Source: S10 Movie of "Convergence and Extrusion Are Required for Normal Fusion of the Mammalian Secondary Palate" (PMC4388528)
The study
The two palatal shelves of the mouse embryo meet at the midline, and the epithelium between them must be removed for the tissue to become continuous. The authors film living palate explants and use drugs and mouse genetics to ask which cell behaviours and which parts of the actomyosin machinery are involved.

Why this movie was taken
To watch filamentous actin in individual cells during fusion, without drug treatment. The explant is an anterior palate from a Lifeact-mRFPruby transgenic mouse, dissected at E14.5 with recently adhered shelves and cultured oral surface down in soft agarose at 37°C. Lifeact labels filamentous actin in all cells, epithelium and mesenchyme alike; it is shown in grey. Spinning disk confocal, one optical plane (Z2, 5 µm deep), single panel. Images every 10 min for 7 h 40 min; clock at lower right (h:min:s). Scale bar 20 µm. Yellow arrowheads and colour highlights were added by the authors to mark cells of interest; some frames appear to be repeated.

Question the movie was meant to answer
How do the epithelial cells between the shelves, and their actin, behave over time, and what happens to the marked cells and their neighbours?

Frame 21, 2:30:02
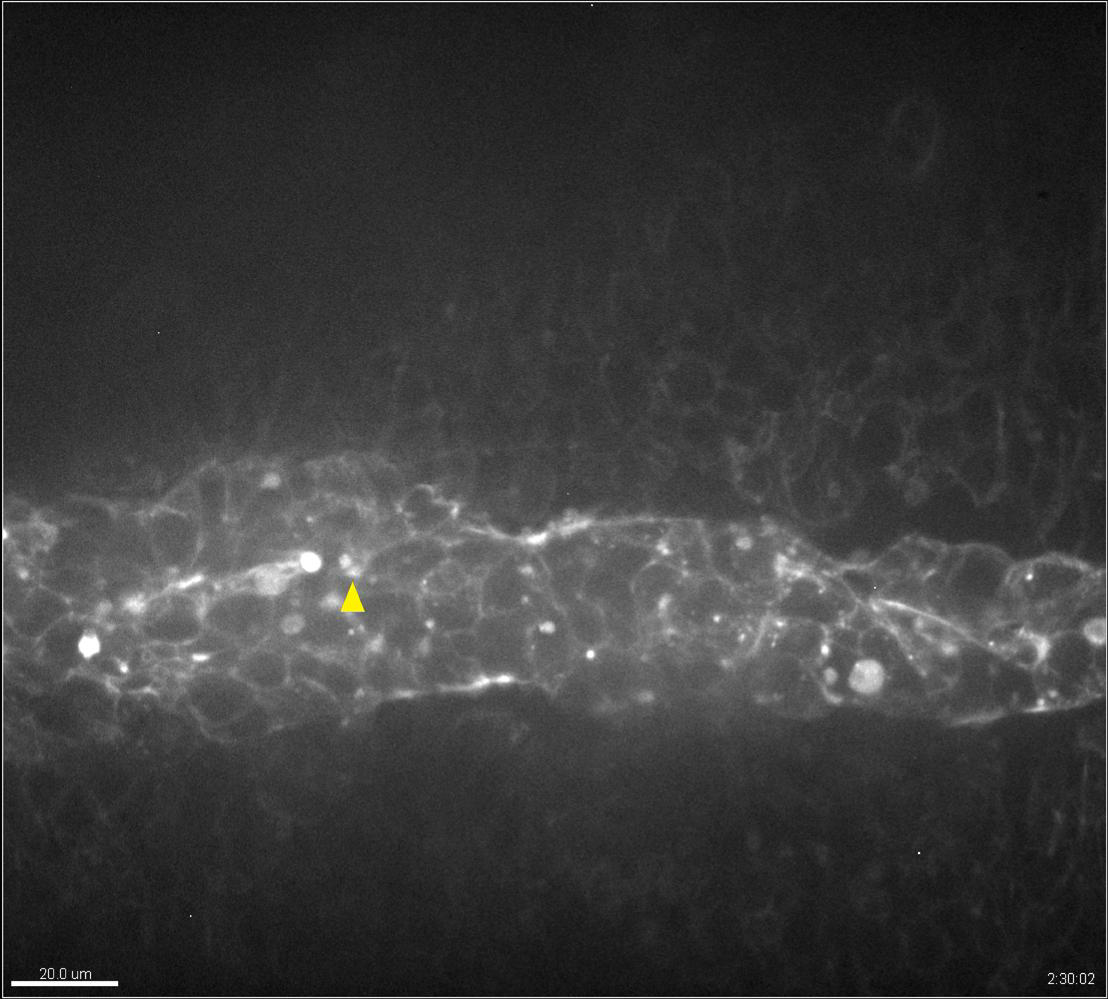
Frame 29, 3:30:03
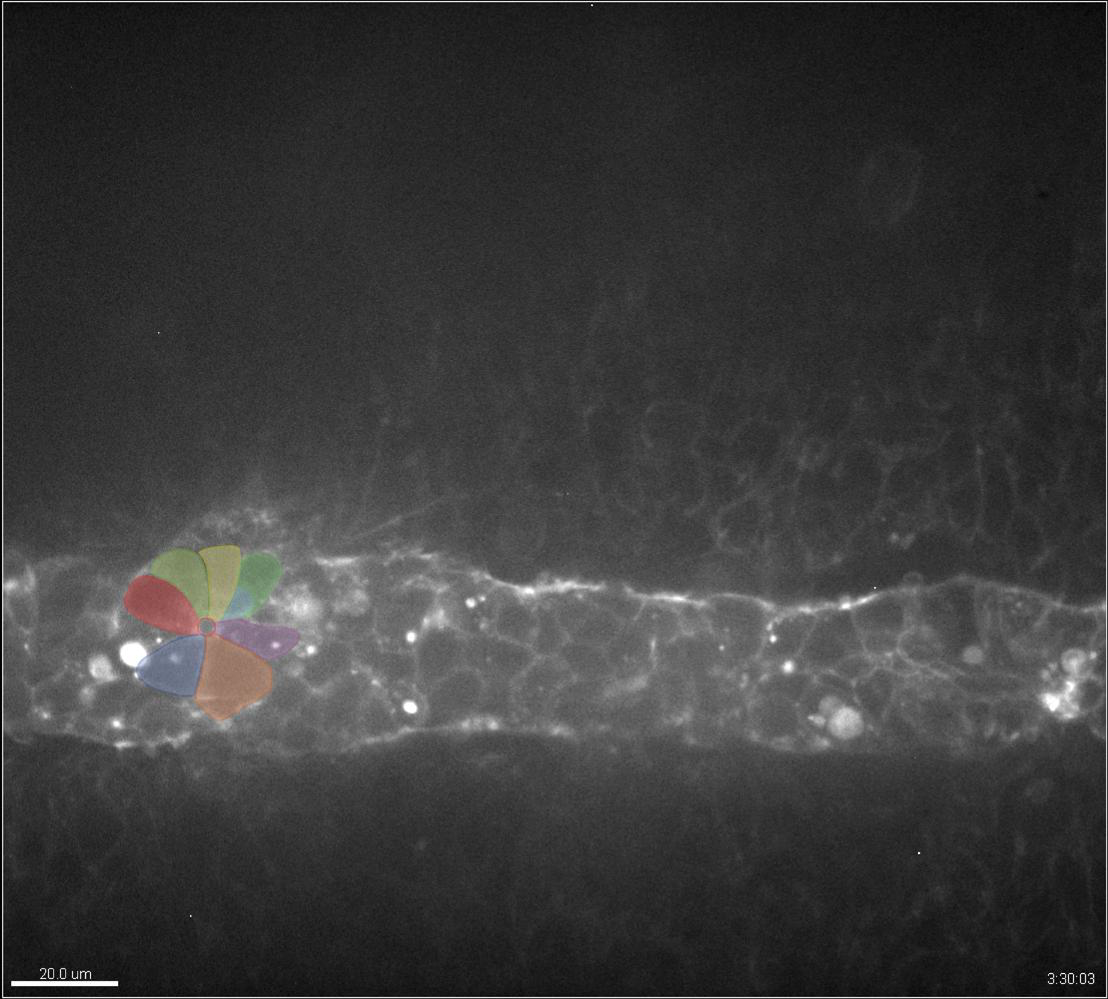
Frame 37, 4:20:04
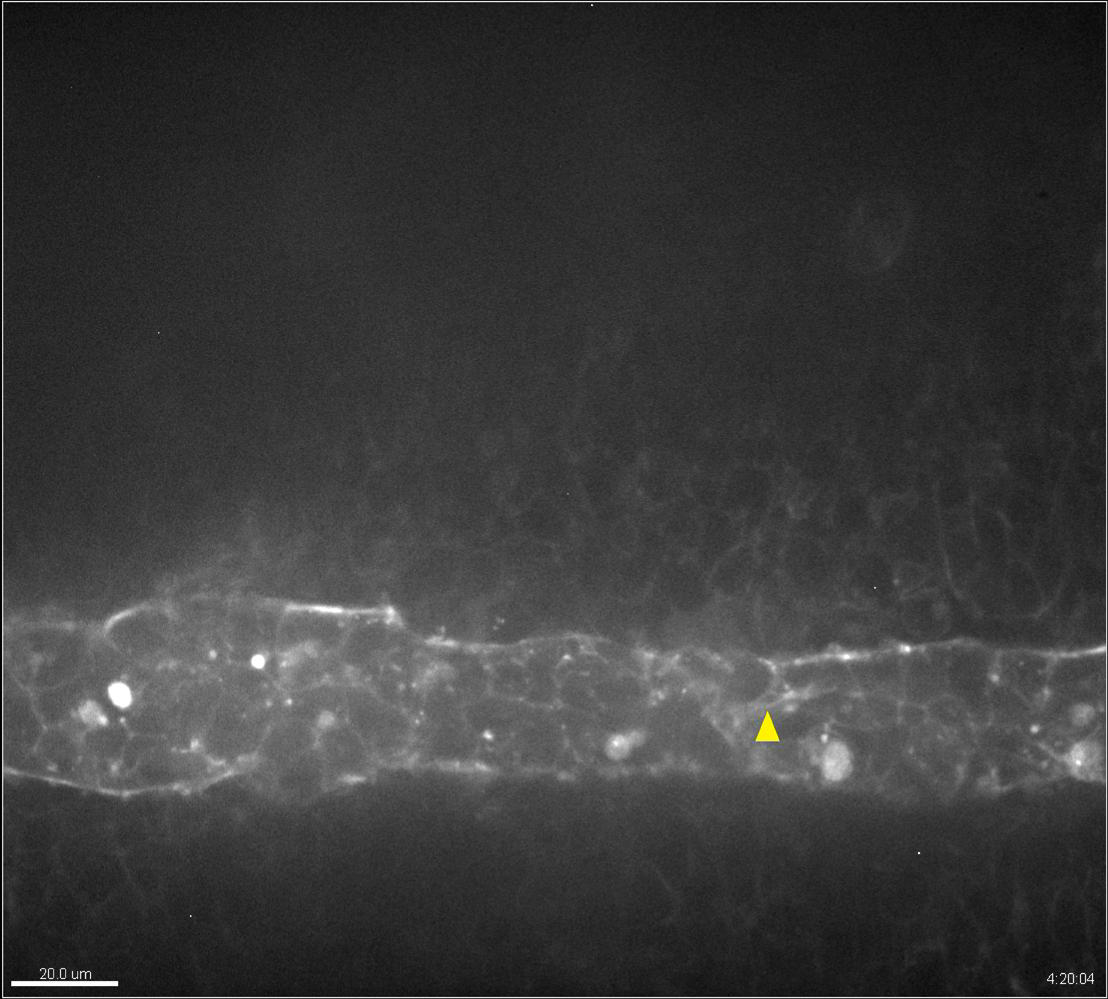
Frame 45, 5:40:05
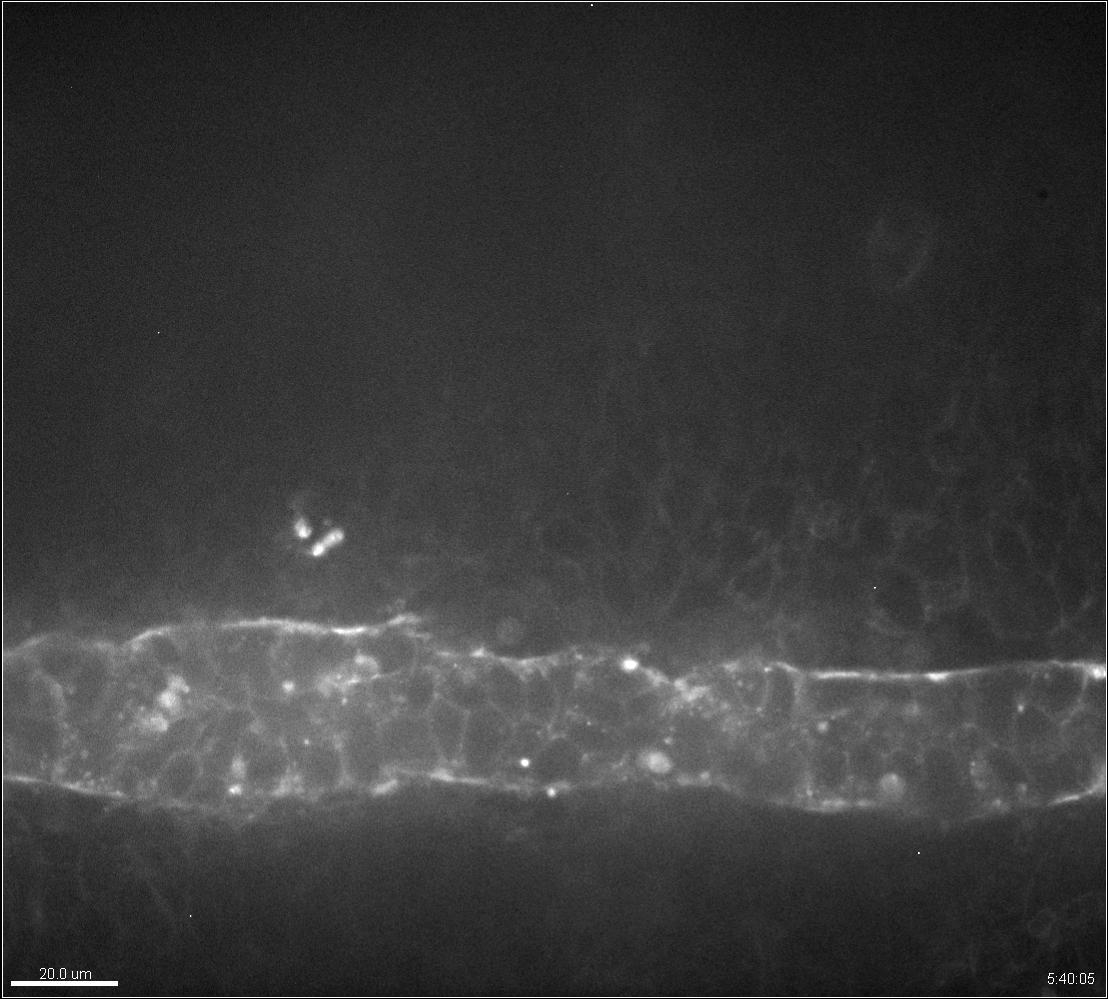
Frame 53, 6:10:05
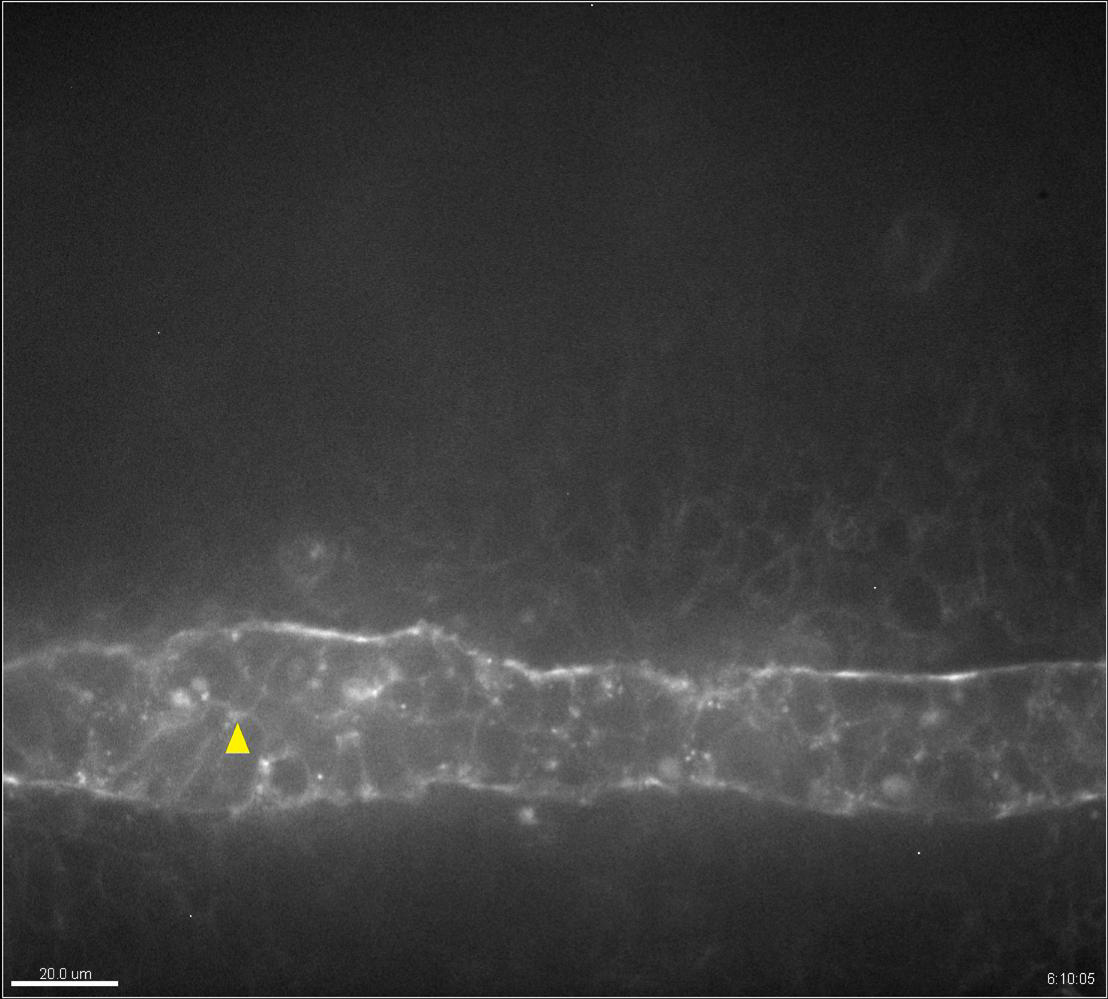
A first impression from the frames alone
Cell-loss-like events recur at the same tissue positions, suggesting local hotspots. Seen: a faint ring-shaped cell deep in the mesenchyme persists for hours and can serve as a landmark. Measured by eye against it, the 3:30 and 6:00 rosette centres lie within a few micrometres of each other, 2.5 h apart. The blebby body at 5:00-5:10 likewise lies close to where the first arrowhead site was at 1:40-2:30. Inference: rosettes may be nucleated repeatedly by a local cue, such as a weak basement membrane, local tension in the bulge, a persistent multicellular vertex or remnant of the previous event, or a dying cell priming its neighbours. The notes treat the rosettes as independent. Cautions: the landmark is over 100 µm away along the seam, bodies are common so coincidence is possible, and the authors chose which sites to mark.

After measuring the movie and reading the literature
Two rosettes share one site; hotspot unproven
In one fusing mouse palate, 2 of 10 pairings of five marked cell-loss-like sites fell within a few micrometres of the same tissue spot hours apart, but an unselected count showed no clear clustering and one pair may be a single lingering body, so a local trigger for cell loss is not shown.

What is missing comes first. To show that palate rosettes recur at hotspots one needs blind scoring in several explants, neighbour tracking, full depth and death or matrix markers. None was available. The one unselected test that could be run did not support recurrence, though it was weak.

As the shelves fuse, midline cells gather into rosettes and some appear to be squeezed out. The first reader saw two rosettes 2.5 h apart, and a blebby body and the first marked site, apparently at the same places. The positions hold up. Of ten pairings among five marked sites, two lie within 6 um, at 2.6 and 2.4 um, and the other eight are 24-110 um apart. For the rosettes the range over settings is 2-6 um with 1-6 um registration error, and the distant mesenchymal ring agrees at 2.9 um. The two places are 24-28 um apart. The body made after rosette 3 lies 5-8 um off, and arrowheads slide about 10-12 um over the tissue, so exact positions depend on the frame chosen.

Chance is not comfortable but not excluded. Two close pairs among five random sites occur in about 0.1-2% of draws within 3-6 um; one pair within 6 um occurs in 22-52%. Sites and pairings were chosen after looking. Automatically found bodies cluster only while flickering bodies count as new; joined over 60 min, p is 0.13-0.32, with power of 39-60%.

S6 and S7 seem to show other depths of the same explant. At the first-site/blebby column bodies appear at 20 um, 5 um, then the surface, where a mass stays from about 3:00 to 6:00 and breaks up as the blebby body appears. That pair may therefore be one lingering mass; yet the 5 um plane dims in between, and its covariation with the surface is matched elsewhere. For the two rosettes, debris is not the answer: the site is unremarkable along the seam. They look like two rosettes rather than one, but neighbours cannot be traced.

The paper shows rosette 2 in Fig 6A-D and counts about six events per section. I found no reuse of sites there. Clustered epithelial death is established in fly epidermis.

I conclude that co-location is real in one explant and its cause is untested. Chance plus a lingering mass is about 65% likely; a true hotspot about 20%, and repeated rosettes primed at one place about 15%.

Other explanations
1. True local hotspot (dying cell priming neighbours, weak basement membrane, bulge tension): about 20%. For: 2 of 10 pairings within a cell diameter by seam and ring registration; random P about 0.1-3% post hoc. Against: no clustering of body onsets after joining tracks (weak power); no other explant; no marker.
2. Rosettes 2 and 3 are one persistent vertex, moving in z: about 10%. For: same place, one plane. Against: no legible rosette in registered crops at 4:10-5:00, surrounding cells look rearranged by 5:40-6:00. Neighbours cannot be followed.
3. Registration error: about 5%. For: 6 um error with the smallest patch. Against: larger patches and the independent ring agree.
4. Within the leading account, the blebby body is part of an older surface mass: about 50% for that pair. For: Z1 mass, break-up at 4:40. Against: bright area at Z2 is only 18-19 um2 at 3:40-4:20 before 40-44 um2 at 4:40-5:00, and Z1-Z2 covariation is not distinctive, so a new cell is possible.
5. Selection by authors and reader: certainly present, size unknown.

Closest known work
Nearest opened: PMC11472926 (opened at cluster passages): Drosophila larval epidermis; clustered apoptosis exceeds randomised simulations, near-simultaneous or about 30 min apart, when ERK protection falls. Same: local clustering of epithelial cell loss. Differs: organism, timescale, proof and mechanism.
PMC4388528 (source, opened): same movie, frequent rosettes and oral/nasal extrusion; no recurrence found.
PMC9188751 (opened at extrusion passages): same tissue; extrusion abundant on oral and nasal surfaces and nearly lost without Bax/Bak; no repeat sites in those passages.
PMC3779319 and PMC8590049 (abstracts only): dying cells can induce death at a distance, or protect neighbours.
Left as new: only the co-location of two palate rosettes 2.5 h apart, n = 1 pair in one explant, plus one weaker pair.

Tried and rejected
Small unconstrained tracking, replaced by coarse-to-fine matching with checks. Apparent clustering of body onsets, lost when flickering bodies are joined. Persistent debris as the reason for rosettes 2/3: not supported. Z1-Z2 covariation as evidence of one mass: weakened by control sites. One combined hotspot: rejected, 24-28 um apart. S6/S7 as repeats: rejected, apparently the same explant; the exactly zero offset between planes may partly reflect fixed camera pattern.

